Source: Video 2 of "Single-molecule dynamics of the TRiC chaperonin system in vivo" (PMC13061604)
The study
The authors use single-particle tracking in living human U-2 OS cells to follow how the chaperonin TRiC and its co-chaperone prefoldin (PFD) interact with proteins during and after their synthesis.

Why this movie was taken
It is part of the basic description of PFD and ribosomes imaged together; no drug treatment is stated for it. PFD carries a HaloTag on its subunit PFD4 (CRISPR knock-in), labelled with JF646 (magenta). Ribosomes carry a SNAP-tag on the large-subunit protein L10A, stably expressed, labelled with TF-TMR (green). Both are labelled sparsely (about 9% of PFD molecules) so that single molecules can be detected. One merged panel; both channels were recorded at the same time by TIRF microscopy (depth under 500 nm) at 37 °C. The methods give 50 ms exposures and 500 frames per series; this file has fewer frames, and its printed clock reads 00:00 s in both the first and last frames, so its real duration is unsure. Scale bar 5 µm.

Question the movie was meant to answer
Do PFD and ribosome spots move together in living cells, and if so, how often and for how long?

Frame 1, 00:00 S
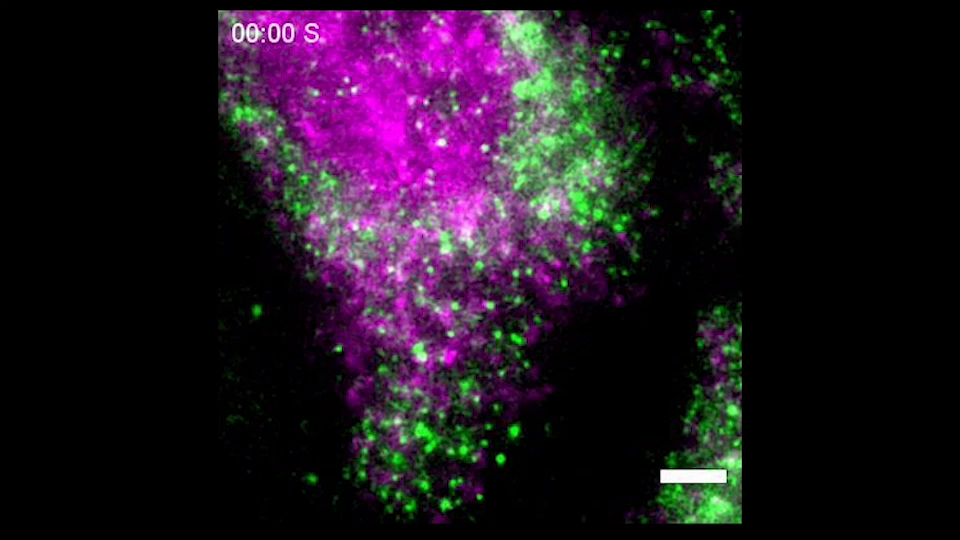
Prefoldin (PFD) is a six-subunit chaperone whose flexible arms hold unfolded protein. From other work, it captures chains such as actin and tubulin, some while they are still being made, and passes them to TRiC, the double-ring chamber where they fold. A ribosome making such a client should therefore carry PFD for a while, and the two should move as one. The movie probes how often that happens and how long each visit lasts.

In this untreated U-2 OS cell, ribosomes crowd the cytoplasm flanking a ribosome-poor centre and thin out into distinct spots in the tapering extension. PFD is mostly a haze, strongest over that centre. The centre is probably the nucleus: inside it lies a patch about 3 µm wide where PFD falls to roughly half while ribosome-channel signal rises as a faint cloud with a few spots, as expected for a nucleolus, where most ribosomal proteins join precursor rRNA (PMC4897761). Canonical PFD subunits have been found in human nuclei (PMC4118604). Free PFD probably diffuses too fast to form a sharp spot in one 50 ms exposure, so a distinct PFD spot suggests a slowed, perhaps bound, molecule.

Several ribosome spots over the centre overlap PFD signal, but the haze alone could produce this. One frame cannot show binding; shared movement must.

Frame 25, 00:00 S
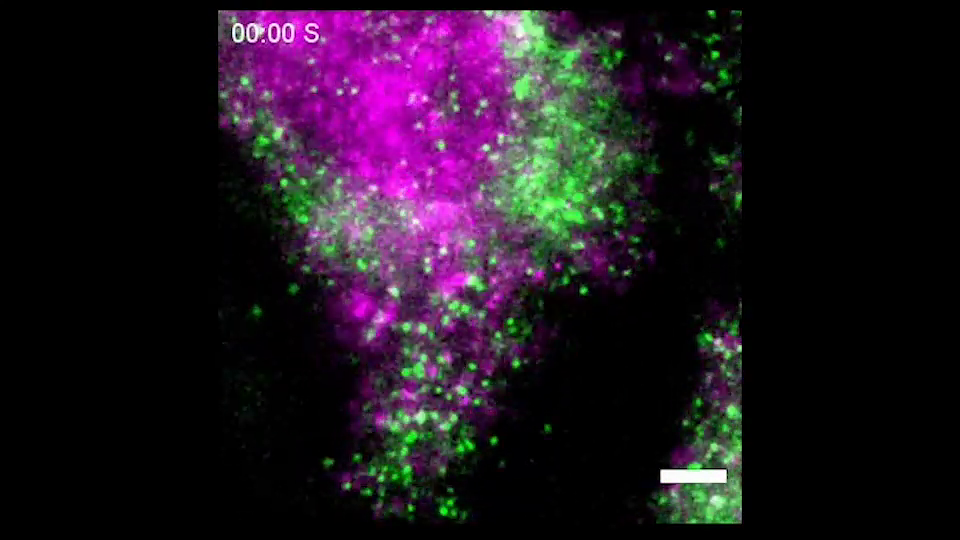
Ribosomes in this cell behave in two ways. Those in the tapering extension keep changing places, and few can be matched from start to end, as expected if many ribosomes or polysomes move freely through the cytosol. Several spots over the ribosome-poor centre stay almost where they were throughout. If that centre is the nucleus they may be L10A in immature large subunits, or ribosomes held in the thin layer beneath it; but ribosome-channel spots outside the cell are just as fixed and are probably dye stuck to the glass, so some central spots could be too.

PFD remains mostly a haze. Its brighter patches in the extension come and go, including one at the left flank by the end, fitting fast diffusion with brief slowing, though chance crowding would look similar.

Pale overlaps over the centre persist, but they are weak evidence: nearly every ribosome spot, even outside the cell where there is no PFD haze, shows about 0.3–0.4 of its brightness in the PFD channel. A real partner must exceed that clearly. I cannot follow any pair moving together through this interval. Brief visits remain possible, and with about 9% of PFD labelled, most real pairs would go unseen.

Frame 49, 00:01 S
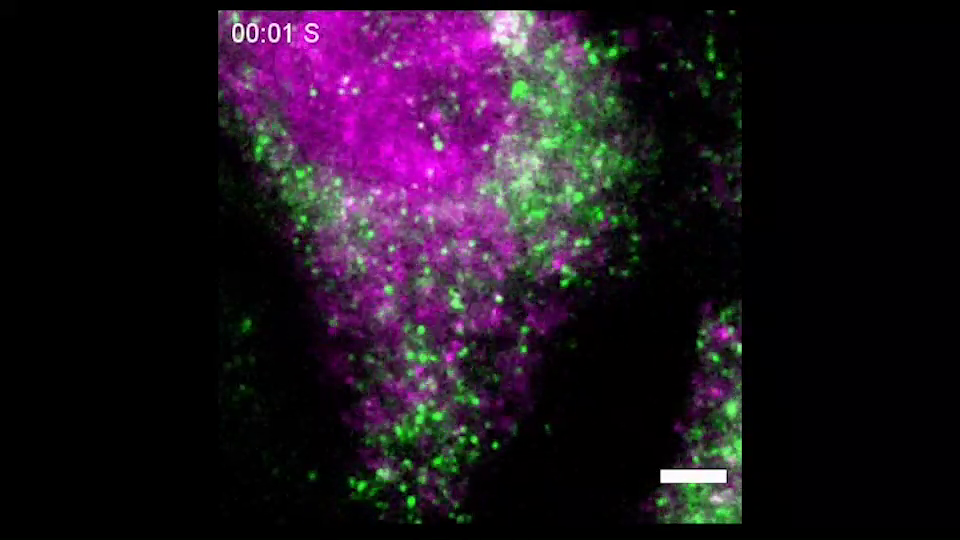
Prefoldin (PFD) and a ribosome now give the first plausible candidate for a lasting encounter. At the base of the extension, near its inner edge, a PFD spot holds one place for about 0.3 s, and then a ribosome signal appears on it in a single step; a ribosome seen roughly half a micrometre away just before may be the one that arrived. Both signals then stay together to the end, about 0.45 s, with PFD at about 0.8 of the ribosome brightness, well above the 0.4 that ribosome spots generally show in the PFD channel. A PFD molecule held on a translating ribosome could do this, but because the pair hardly moves, a trapped complex would look the same, and PFD waiting before the ribosome came could mean a slow PFD site rather than capture of a chain.

Other ribosome spots just below the centre also stay fixed with pale overlap, but their PFD signal is mostly near the general level, so neither binding nor release need be read into its small changes.

Elsewhere, the concentrated PFD patch on the left flank disperses while ribosomes in the extension keep exchanging places, which supports rapid PFD diffusion with only transient crowding. Several ribosome spots over the centre remain fixed.

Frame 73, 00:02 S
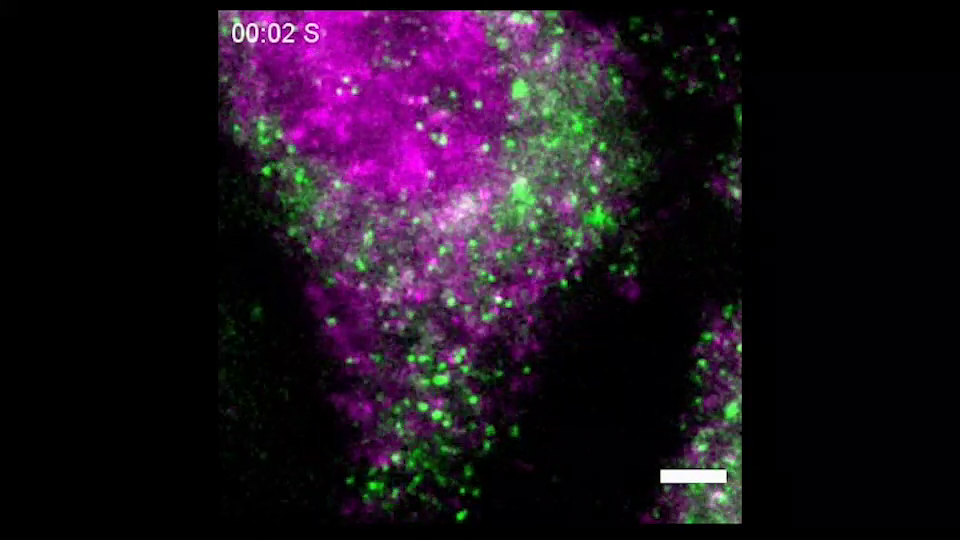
The candidate PFD–ribosome pair at the base of the extension has lasted through the whole interval, which makes a chance meeting less likely. Free PFD should diffuse out of such a small spot almost at once, yet both signals stay together with no break, adding about 1 s for roughly 1.4 s in total, and PFD stays at about 0.8 of the ribosome brightness, twice the level that ribosome spots usually show in the PFD channel. PFD held by a nascent chain on a slow or anchored ribosome would fit. The spot still shifts by no more than about 0.2 µm, however, so a stuck particle carrying both dyes remains possible, and its true dwell time is unknown because it has not yet ended.

By contrast, the pale patches just below the centre form, fade and re-form over broad areas. They are probably PFD haze overlapping crowded ribosomes rather than single bound pairs.

Ribosomes in the extension keep rearranging while the central spots stay fixed, and I see no clear pair travelling together.

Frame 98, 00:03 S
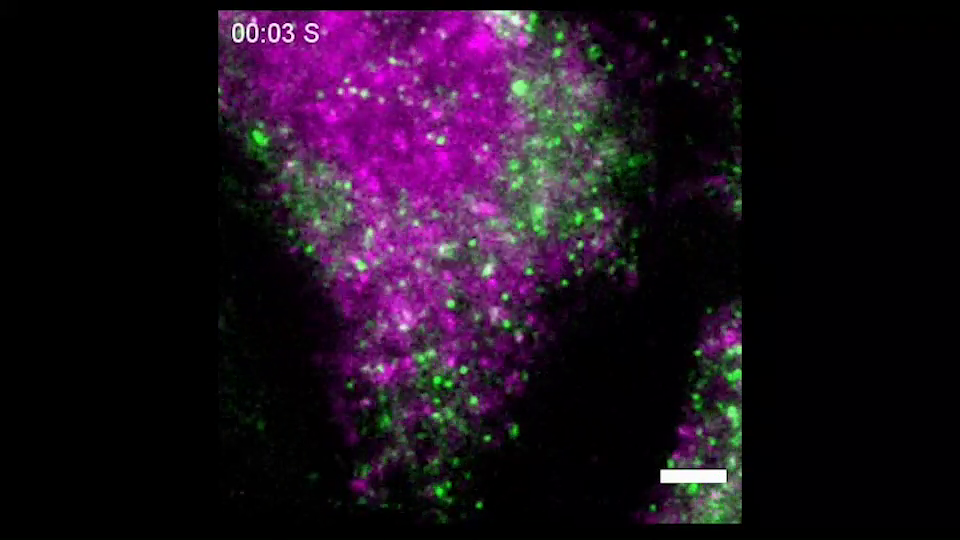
The candidate PFD–ribosome encounter at the base of the extension now appears to end. Both signals stay together through roughly the first 0.4 s, then PFD drops in one step to the level any ribosome spot shows, while a ribosome spot remains in nearly the same place to the end. Co-presence totals about 1.8 s. The drop coincides with a second ribosome coming close enough to merge with the first for a few images. PFD may have released the nascent chain or handed it on, but one-step bleaching of a single JF646 dye would look the same. Losing one signal alone weakens the idea of a stable particle carrying many copies of both dyes, though it doesn't exclude single dyes.

Two new candidates begin at almost the same moment. A fixed ribosome nearer the left flank gains PFD in one step and keeps it for the remaining 0.6 s. At the extension edge facing the neighbouring cell, a compact spot with both signals forms and persists for the remaining 0.7 s. Neither travels, so binding and anchored overlap remain hard to separate.

The broad pale patch below the centre disperses early, supporting transient crowding. Farther out, the ribosomes keep rearranging, and I still see no pair clearly travelling together.

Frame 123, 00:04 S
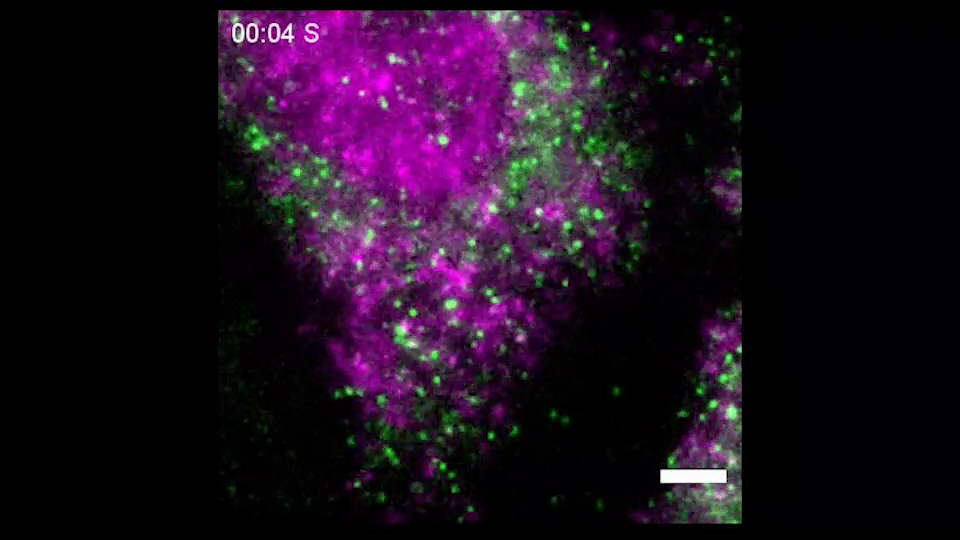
Prefoldin (PFD) keeps its second candidate ribosome visit, at the edge of the extension facing the neighbouring cell. The spot carries both signals in every image of this 1 s interval, at about equal strength and in nearly the same place, bringing co-presence to about 1.7 s. PFD held on an anchored, translating ribosome would fit, but so would a stuck particle, because the spot does not travel.

The left-flank ribosome behaves differently. It carries PFD for the first 0.3–0.4 s, so its visit lasts about 0.95 s in all, and then PFD falls most of the way to the level any ribosome spot shows while the ribosome stays in place to the end. Release, or bleaching of one JF646 dye, would look the same. A fixed ribosome at the middle of the extension base shows only fluctuating PFD, near that general level for most of the interval, which looks more like passing haze than binding.

Over the centre, at least four long-fixed ribosome-channel spots disappear abruptly while the brightest stays. Sudden loss fits bleaching of single TF-TMR dyes better than dispersal, though release or movement out of the evanescent field would look similar. I see no pair moving together.

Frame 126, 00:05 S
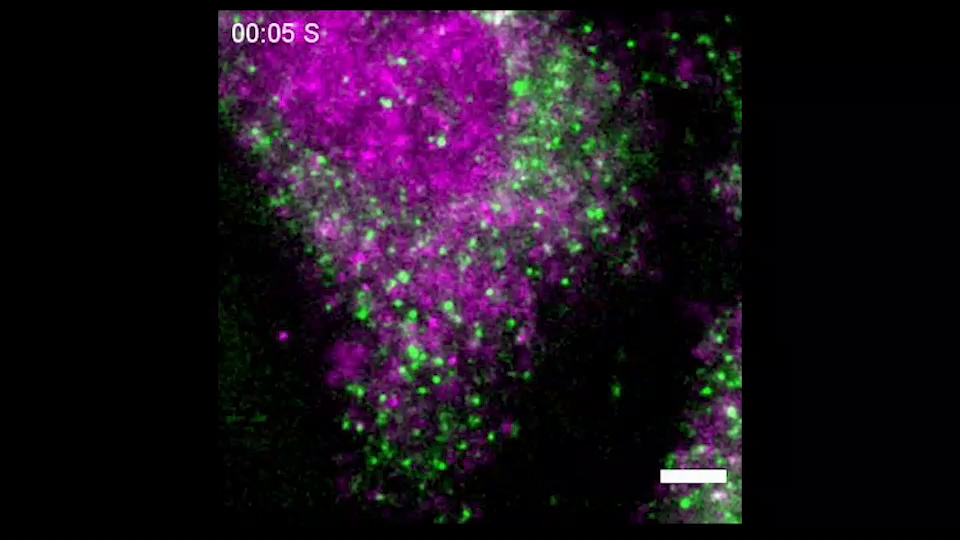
Prefoldin (PFD) loosens its second candidate ribosome visit in this interval of only about 0.15 s. At the extension edge facing the neighbouring cell, the compact double-signal spot is still there at first, then dims and smears, and by the last image a broader PFD patch sits against a weak ribosome spot. I would end the clear co-presence here, at about 1.7 s. PFD may be leaving, but the signals also varied before, and the pair never travelled, so binding is still unproven.

A ribosome cluster in the mid-extension shows a briefer pattern. PFD overlap at its lower part lasts about two frames, then mostly fades while the ribosome signal remains, fitting a visit near 0.1 s or passing haze.

Outside the cell, a new JF646 spot appears, shifts by about half a micrometre and then stays put for the two remaining images. This is probably dye or released protein settling on the glass, direct evidence that stillness alone does not mean ribosome binding.

PFD patches in the extension redistribute from frame to frame, as fast diffusion predicts. The brightest of the fixed ribosome-channel spots over the centre are still visible.

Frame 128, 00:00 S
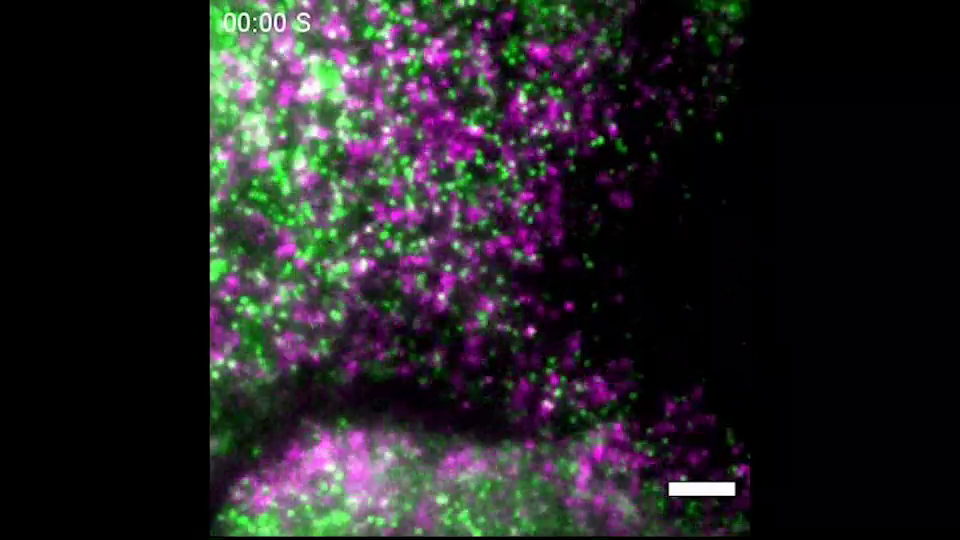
TRiC, rather than prefoldin (PFD), is almost certainly the chaperone now in view. The movie cuts to other cells and the clock restarts; image for image this is the footage the same study publishes as its TRiC–ribosome movie, so it appears here by an editing slip. Nothing here is a change over time, and the second PFD visit in the first cell was cut off near its apparent end.

TRiC is the next station in the pathway: a roughly 1 MDa double ring (PMC11004407) to which PFD delivers chains and which can also bind some of them while they are still on the ribosome. This broad cell shows no chaperone-rich, ribosome-poor centre, so the evanescent field probably samples mostly cytoplasm. Ribosomes are densest deep inside the cell and thin out toward its free edge. TRiC appears as many small patches and spots rather than an even haze. Its larger size should slow it enough to form sharper spots in 50 ms, though labelling and contrast also differ.

Toward the edge most TRiC and ribosome spots are separate, with a few overlaps, including one near the neighbouring cell. In the crowded interior, chance overlap is likely.

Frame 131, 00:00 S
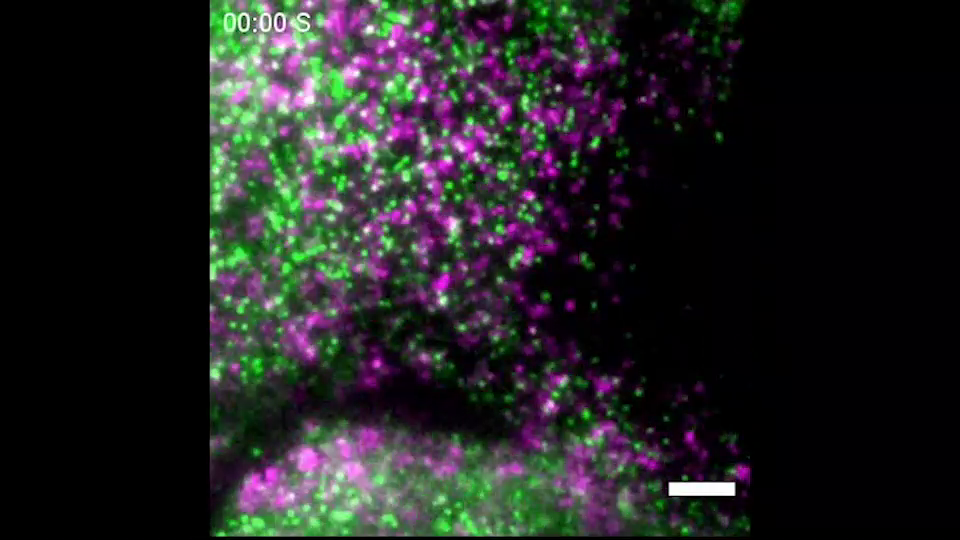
TRiC redistributes within this roughly 0.15 s, faster than most of the crowded ribosomes can be followed. A TRiC-rich area in the cell interior breaks into separate spots, and a broad patch in the neighbouring cell splits into smaller ones. This fits rapid diffusion with short pauses, so patchy TRiC needn't mean many bound molecules.

The overlap near the neighbouring cell persists in nearly the same place, though both signals weaken, making it a candidate visit of at least about 0.15 s. A second candidate is cleaner because it lies just beyond the dense cytoplasm, where there is little to overlap by chance: one isolated spot carries both TRiC and ribosome signal in every image, far more ribosome signal than TRiC-only spots show. A TRiC complex engaged with a nascent chain would look like this. Neither spot has travelled, so an anchored complex and fixed overlapping dye remain equally possible.

Deep inside, ribosome signal forms short elongated tracts that change shape. These could be neighbouring ribosomes on ER or polysomes, or chance alignment. No pair clearly moves together.

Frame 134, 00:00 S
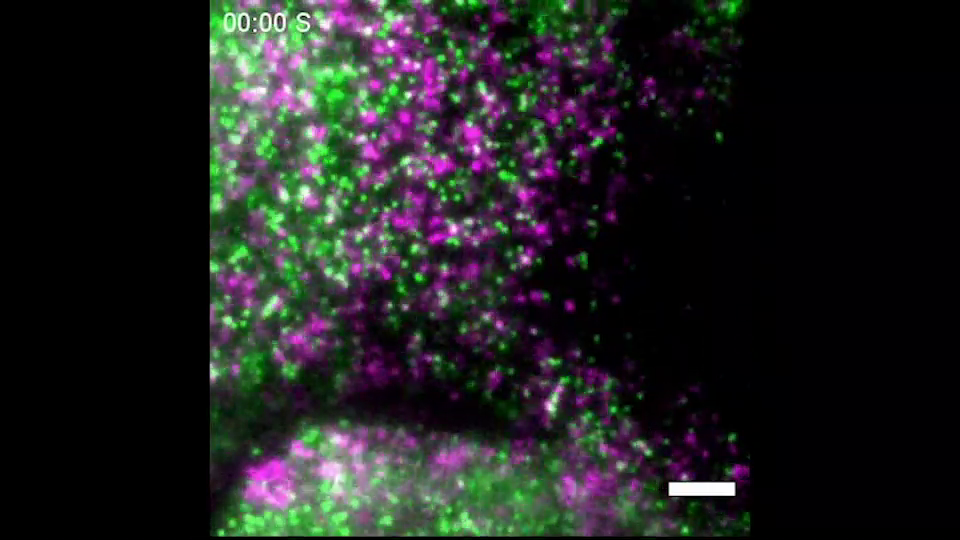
TRiC keeps its candidate ribosome visit near the neighbouring cell for another two images, bringing it to at least about 0.25 s. The overlap now stretches into a short streak. A bound pair shifting during the exposure could do this, but the streak is mostly ribosome signal beside the overlap, so adjacent ribosomes are likelier and it isn't yet shared travel. The isolated spot outside the dense cytoplasm also keeps both signals, in the same place and at nearly equal strength, for the same 0.25 s.

Deeper in the cell, a bright TRiC patch beside a ribosome shrinks and disappears while the ribosome spot, with weaker overlap, stays in place. That looks more like TRiC passing by than release from that ribosome. TRiC elsewhere redistributes just as fast, and in the neighbouring cell its separate patches give way to one strong patch near the end, again fitting transient crowding.

The elongated ribosome tracts largely dissolve within a frame or two, so motion blur or chance alignment now seems likelier than the stable ER rows or polysomes I suggested. No pair clearly travels together.

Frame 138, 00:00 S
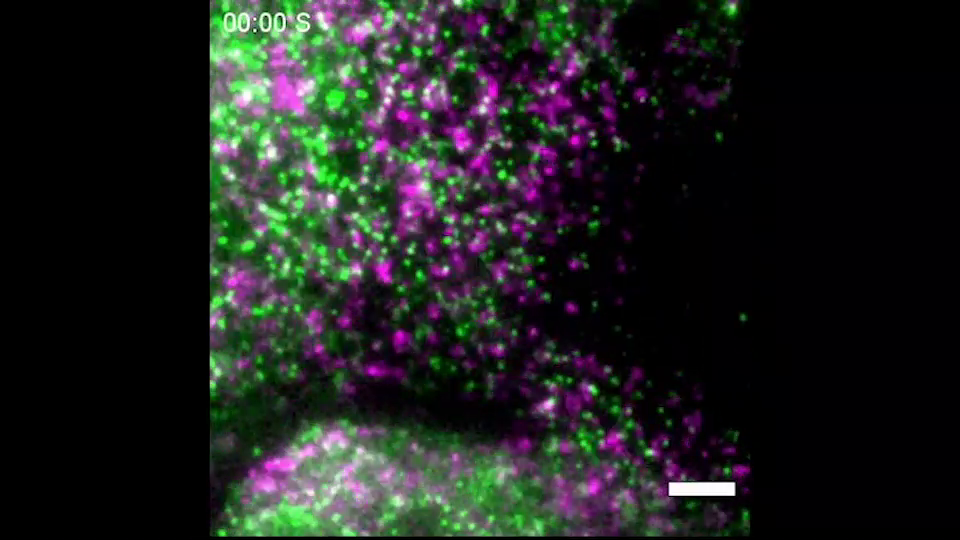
TRiC prolongs both of its candidate ribosome visits. Near the neighbouring cell, the overlap stays in nearly the same place with both signals present throughout, beside the ribosome streak at first and then as a loosening smear. This adds about 0.15 s, for roughly 0.4 s in total. The isolated spot outside the dense cytoplasm also lasts to about 0.4 s, but its ribosome signal halves in the last image while TRiC stays strong, which could be bleaching of a single TF-TMR dye or the start of separation.

TRiC elsewhere keeps rearranging: one interior patch elongates and then breaks up, while another forms deeper in the cytoplasm and broadens, and the strong patch in the neighbouring cell thins into a band along its margin. A bright ribosome spot or cluster in the interior stays fixed meanwhile, without matching the TRiC movement.

A ribosome-channel spot appears outside the cell, probably stuck dye or debris, so stillness is weak evidence for anchored ribosomes too. I see no clear co-travelling pair.

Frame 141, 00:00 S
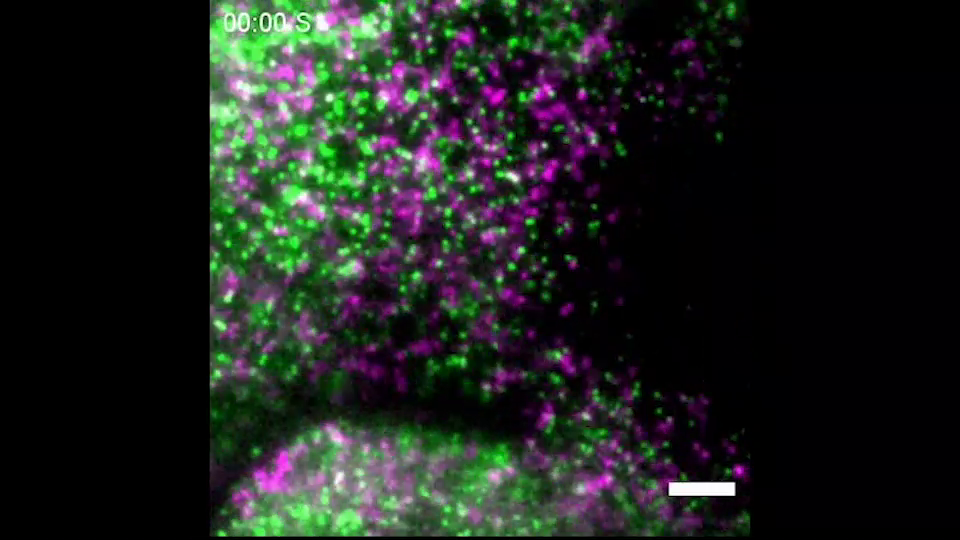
TRiC keeps redistributing quickly over this roughly 0.15 s, and its candidate ribosome visit near the neighbouring cell becomes harder to defend. The pale spot fades partway through; by the end a more TRiC-dominated patch lies slightly to one side. The pair may have shifted or separated, or a different TRiC may have arrived, so I wouldn't extend its dwell time much beyond 0.4 s.

The isolated spot outside the dense cytoplasm now resolves in the opposite order to release: its ribosome signal fades out while TRiC stays in place. Bleaching of the ribosome's dye is the simplest reading, with TRiC still held there, but a ribosome leaving TRiC behind, or TRiC stuck to the glass from the start, is possible.

In the cell interior, a broad TRiC patch thins and breaks up while another gathers nearby, again fitting transient crowding. Along the neighbouring cell's margin, TRiC stays concentrated while its outline changes, perhaps because molecules exchange within a ribosome-poor or thicker pocket.

A peripheral ribosome holds its position without clear TRiC overlap, so anchoring alone doesn't imply a visit. The ribosome-channel spot outside the cell has gone. A bright double-signal streak appears in the interior only at the end, too briefly to show co-travel.

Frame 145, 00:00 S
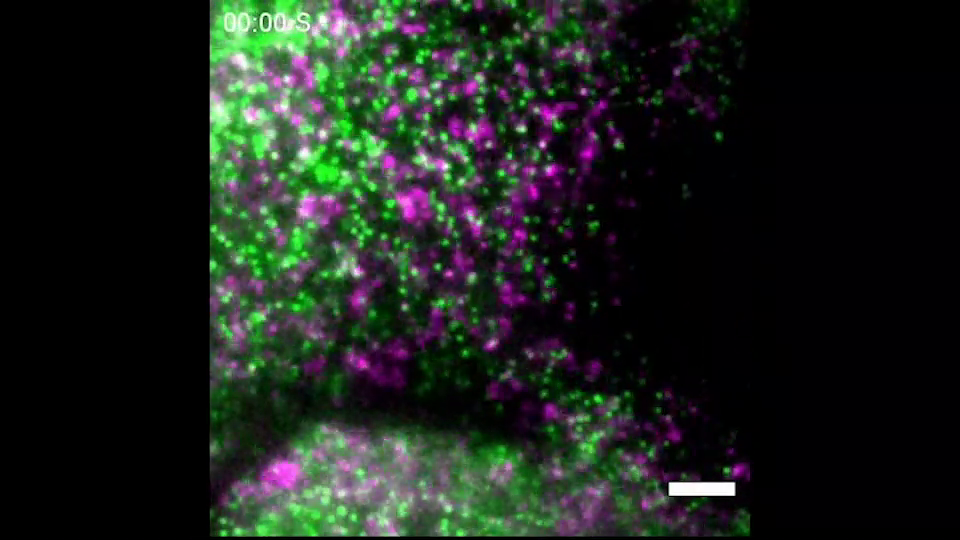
TRiC gathers and disperses within about 0.15 s, mostly without ribosomes following. In the cell interior, a diffuse TRiC-rich area brightens step by step into a compact patch with no matching ribosome accumulation. Because it builds over successive images, slowed exchange or a thicker or ribosome-poor pocket is possible, though several TRiC complexes meeting by chance would look similar. Along the neighbouring cell's margin, concentrated TRiC spreads out and then gathers again at nearly the same place, supporting the idea of a favoured pocket through which molecules exchange.

A ribosome deeper in the cell roughly holds its position while TRiC beside it disperses, which looks more like passing TRiC than a lasting visit. At the former candidate near the neighbouring cell, a TRiC spot ends without clear ribosome signal, so its dwell time stays near 0.4 s. The isolated TRiC spot outside the dense cytoplasm, already without its ribosome signal, also disappears, so TRiC outlasted the ribosome signal there by about 0.2 s before leaving or bleaching. The late double-signal streak doesn't persist as a recognisable pair, and no co-travel is clear.

